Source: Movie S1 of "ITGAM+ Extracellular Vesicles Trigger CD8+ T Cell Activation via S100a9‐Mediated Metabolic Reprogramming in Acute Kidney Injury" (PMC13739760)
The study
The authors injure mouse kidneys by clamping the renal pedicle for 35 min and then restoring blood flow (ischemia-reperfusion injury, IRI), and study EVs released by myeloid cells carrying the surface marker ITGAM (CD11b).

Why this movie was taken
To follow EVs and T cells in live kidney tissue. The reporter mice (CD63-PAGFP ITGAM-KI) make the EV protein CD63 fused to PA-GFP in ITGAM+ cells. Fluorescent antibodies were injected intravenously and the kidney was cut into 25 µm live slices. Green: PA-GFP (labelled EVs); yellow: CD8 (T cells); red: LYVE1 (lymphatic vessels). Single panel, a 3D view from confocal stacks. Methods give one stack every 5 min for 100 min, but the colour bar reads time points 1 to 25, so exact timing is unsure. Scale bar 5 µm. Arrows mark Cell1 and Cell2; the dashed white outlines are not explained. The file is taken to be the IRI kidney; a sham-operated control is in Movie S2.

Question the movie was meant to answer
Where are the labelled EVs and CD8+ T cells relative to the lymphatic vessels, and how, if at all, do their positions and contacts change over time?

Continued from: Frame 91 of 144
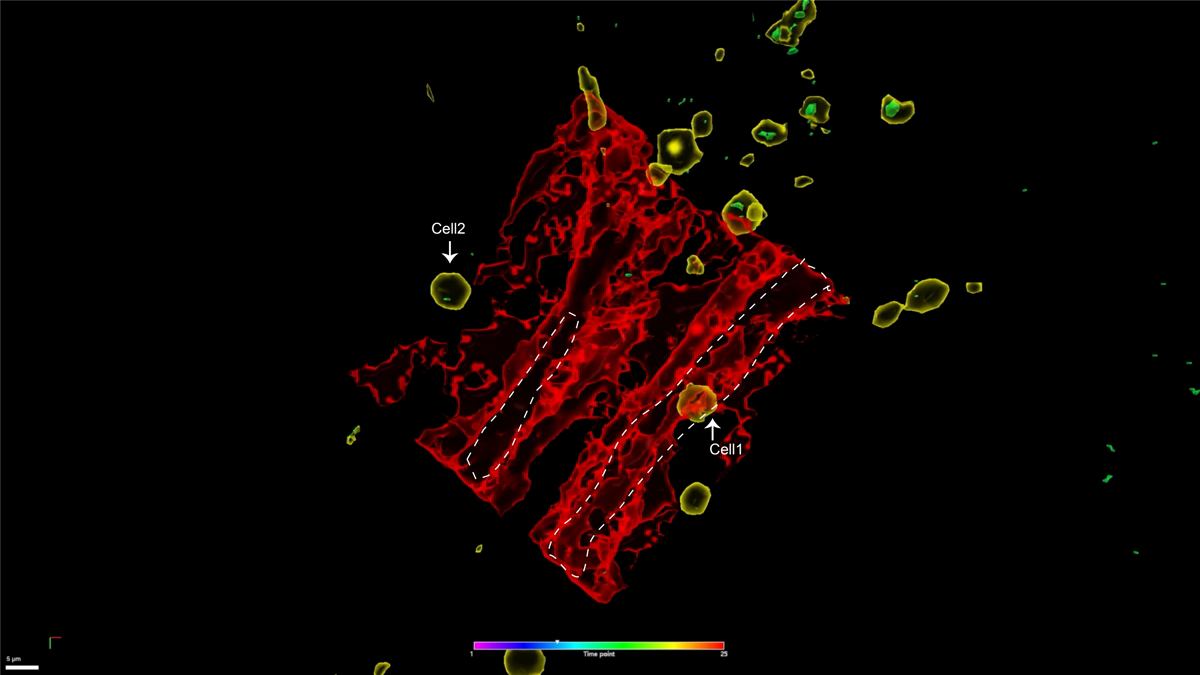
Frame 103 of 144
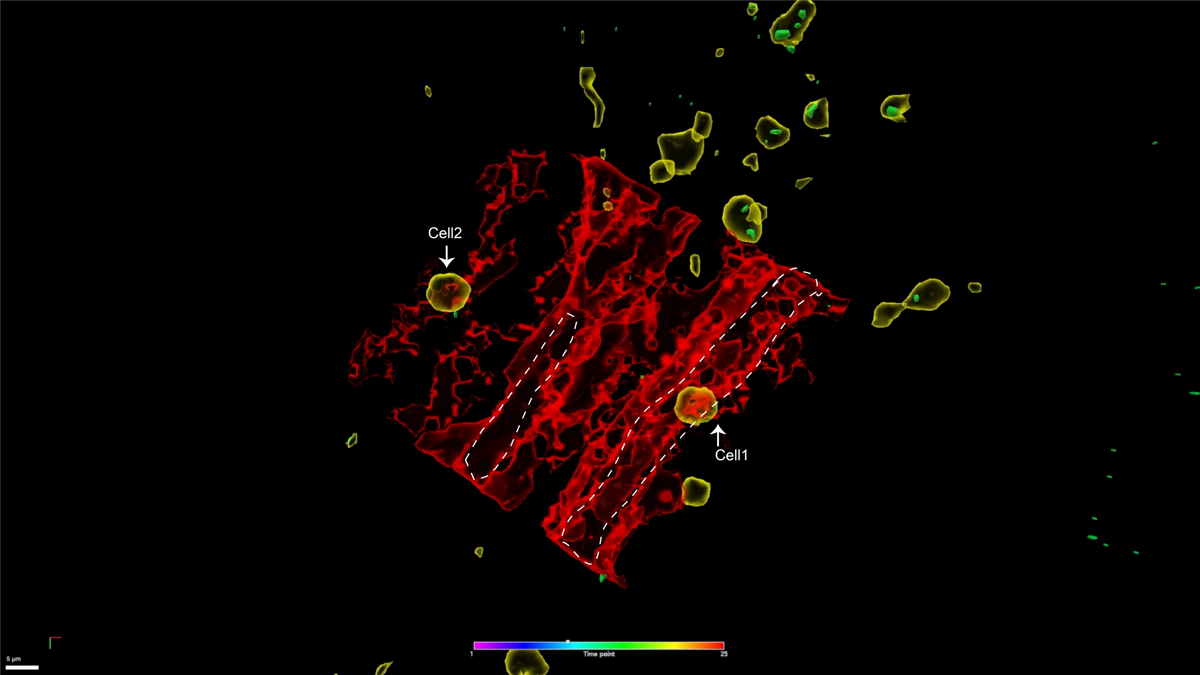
Cell2 has stopped after its outward run, as migrating T cells often do between bouts of crawling. Over one time point its centre moves less than 1 µm and its body stays round, about 6 µm across. It has not kept the CD63 punctum inside its outline: a similar one now lies at its lower edge, about 2–3 µm from the earlier position. If it is the same punctum, it had stayed almost still until Cell2 arrived, so Cell2 may have touched or pushed it; stable uptake looks unlikely. LYVE1 mesh reappears across and beside the stationary Cell2, so overlap or unstable detection explains that signal better than a return to the vessel.

Cell1 stays rounded at the channel's edge, with neither a new process nor obvious CD63, so its contact persists without resolved entry.

Near the upper vessel, several CD8+ cells retain CD63 bodies, and in another to the side a speck that was barely detectable becomes clearer in the same cell. CD63 is also clearer again just beyond the lower end of Cell1's limb, 1–2 µm from where a body has come and gone; renewed detection is more likely than transport, because no passage along the channel is seen.

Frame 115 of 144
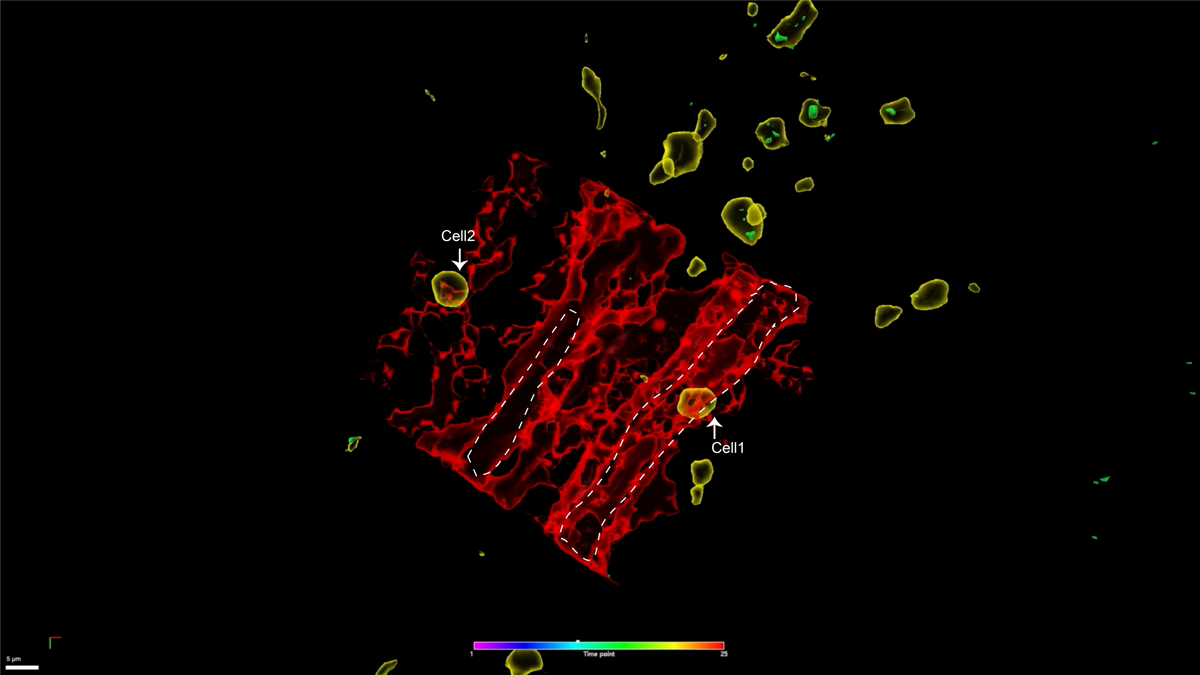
Both marked CD8+ T cells are now holding position, one against the lymphatic and one away from it, so contact and detachment each outlast a single step. Cell1 flattens slightly, to about 6 by 5 µm, and its centre moves less than 1 µm. It sends out no new process and shows no obvious CD63, and it still straddles the channel's edge, so entry remains unproven. Cell2 also stays put, and the CD63 punctum at its lower edge is barely detectable. Detected CD63 falls by more than a third across the field in this one step, so the punctum's loss does not tell whether Cell2 was touching it.

An unmarked T cell below Cell1 is more active. It shifts about 3 µm, loses its overlap with LYVE1 and leaves a small CD8+ piece behind it, perhaps a trailing uropod or a second cell.

Near the upper vessel, several CD8+ cells retain CD63 bodies. The speck in the cell to the side has gone, as has the signal beyond Cell1's limb, so such brief appearances are weak evidence for uptake or transport.

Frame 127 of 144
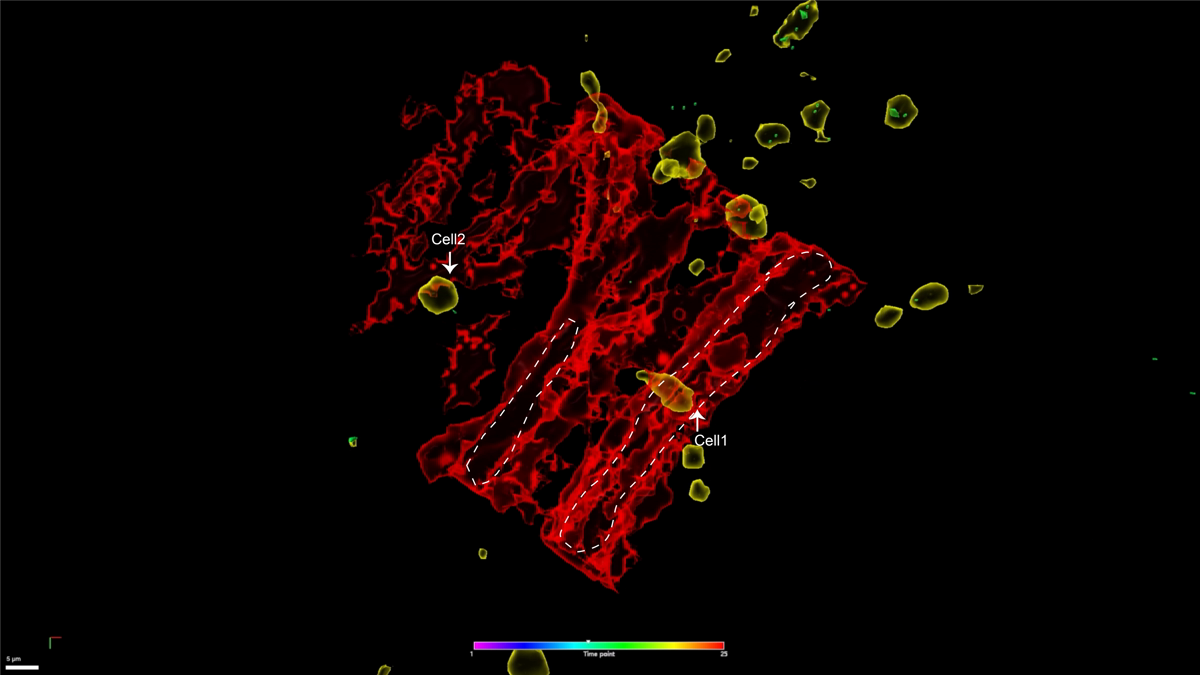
Cell1 has switched from holding at the lymphatic to crawling across it. In one time point this CD8+ T cell stretches from roughly 6 to 10 µm, its centre advances about 4–5 µm, almost straight across the vessel, and its rear clears the near edge of the outlined channel while a narrow front passes the far edge. The neighbouring CD8+ cells near the upper vessel stay put, so this is probably active migration. The process ends where the tiny CD8+ fragment lay, so that fragment may have been the tip of a process too thin to detect, or a separate piece that Cell1 has reached. Cell1 now overlaps the channel fully, but its crosswise path fits passage over or under the vessel as well as entry. It carries no obvious CD63.

Cell2 drifts about 2 µm farther out, with a CD63 punctum again beside it.

Below Cell1, the two CD8+ pieces separate, favouring two cells over a trailing uropod.

Several upper CD8+ cells lose their large CD63 bodies or keep only specks. Detected CD63 is now only about 4% of its starting area both inside these cells and outside them, so the loss looks field-wide, as from photobleaching, rather than release or digestion by particular T cells. How lasting their association with CD63 was cannot be judged from so faint a signal.

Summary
CD8+ T cells in this injured kidney slice make contacts of differing outcome with LYVE1+ lymphatics. The movie is a series of 12 still states, each one time point on the colour bar, so it covers time points 1 to 12 of 25. Frame 127, held to the end, is time point 12, or about 55 min if stacks are 5 min apart.

Cell1 starts against the outer wall, slides about 2 µm along it, sends a process across the outlined channel by frame 19, and withdraws it by frame 43. It extends a bud at frame 55, then rests at the same spot from about 30 to 50 min. At frame 127 it elongates and moves 4–5 µm across the outline, probably by active crawling. Cell2 touches the other limb until about frame 67, then detaches and travels roughly 11 µm outward by frame 91 (about 40 min) before stopping.

Several nearly stationary CD8+ cells near the upper vessel overlap CD63 bodies. Detected CD63 area falls steadily to about 4% of its start, by nearly the same proportion inside and outside these cells. LYVE1 mesh comes and goes too fast for vessel growth, probably through unstable surface detection, and while present it masks CD63 in the cells it overlaps.

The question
The movie answers this partly. Most labelled CD63 signal lies in the interstitium or overlaps CD8+ cells near the upper vessel (frames 1 and 31), with only a few puncta inside the outlines. The puncta that can be followed stay nearly in place, with no traceable passage along the channels. T cell contacts do change: Cell1 moves from the outer wall to span the channel (frames 1, 19 and 127), whereas Cell2 leaves its wall (frames 67 to 91). This fits entry by Cell1, but crossing above or below the vessel remains possible without a side view. Neither marked cell clearly carries CD63, so the movie does not show EV-loaded T cells entering lymphatics. That negative is weak, because LYVE1 overlaps Cell1 and the signal had mostly faded by the time it crossed. In the sham movie, a round CD8+ cell overlapping LYVE1 signal moves little, but it is another kind of view with one such cell, so it cannot establish an injury effect.

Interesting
1. Cell1 extends, retracts and re-extends at one spot before crossing (frames 19 to 127). At frame 19 its body covers the stretch of wall where a CD63 cluster lay at frame 1, so the site might be marked by EVs, or this may be chance. It may be testing a permissive endothelial junction; dendritic cells prefer multicellular junctions of lymphatic endothelium, guided by CCR7 (PMC11294460), and LFA-1/ICAM-1 contributes to T cell transmigration and crawling in skin lymphatics (PMC8161367). Confidence is moderate for repeated probing, low for a portal or an EV cue. VE-cadherin labelling, cross-sectional views and blockade of CCR7 or LFA-1 would test this.

2. CD63 bodies overlap mostly sessile CD8+ cells, while the two tracked movers lack clear cargo. EV contact might favour retention, or these could be the cells' own compartments if activated CD8+ T cells switch on ITGAM, since cytotoxic T cells make CD63+ vesicles in their multivesicular bodies (PMC9065447). Confidence is low, with few cells and masking by LYVE1. Transferring reporter-negative CD8+ T cells into reporter mice and tracking many would separate acquired from endogenous signal.

3. CD63 falls in the interstitium and inside CD8+ outlines at nearly the same rate, while most CD8+ outlines persist (frames 1 to 127). I am confident of the fall but not its cause. The even loss makes photobleaching likeliest, and in the sham movie all three signals also dim smoothly while the scene barely changes; degradation or dispersal remains possible. Slices imaged only at the start and end, with a lysosomal inhibitor arm, would distinguish these.

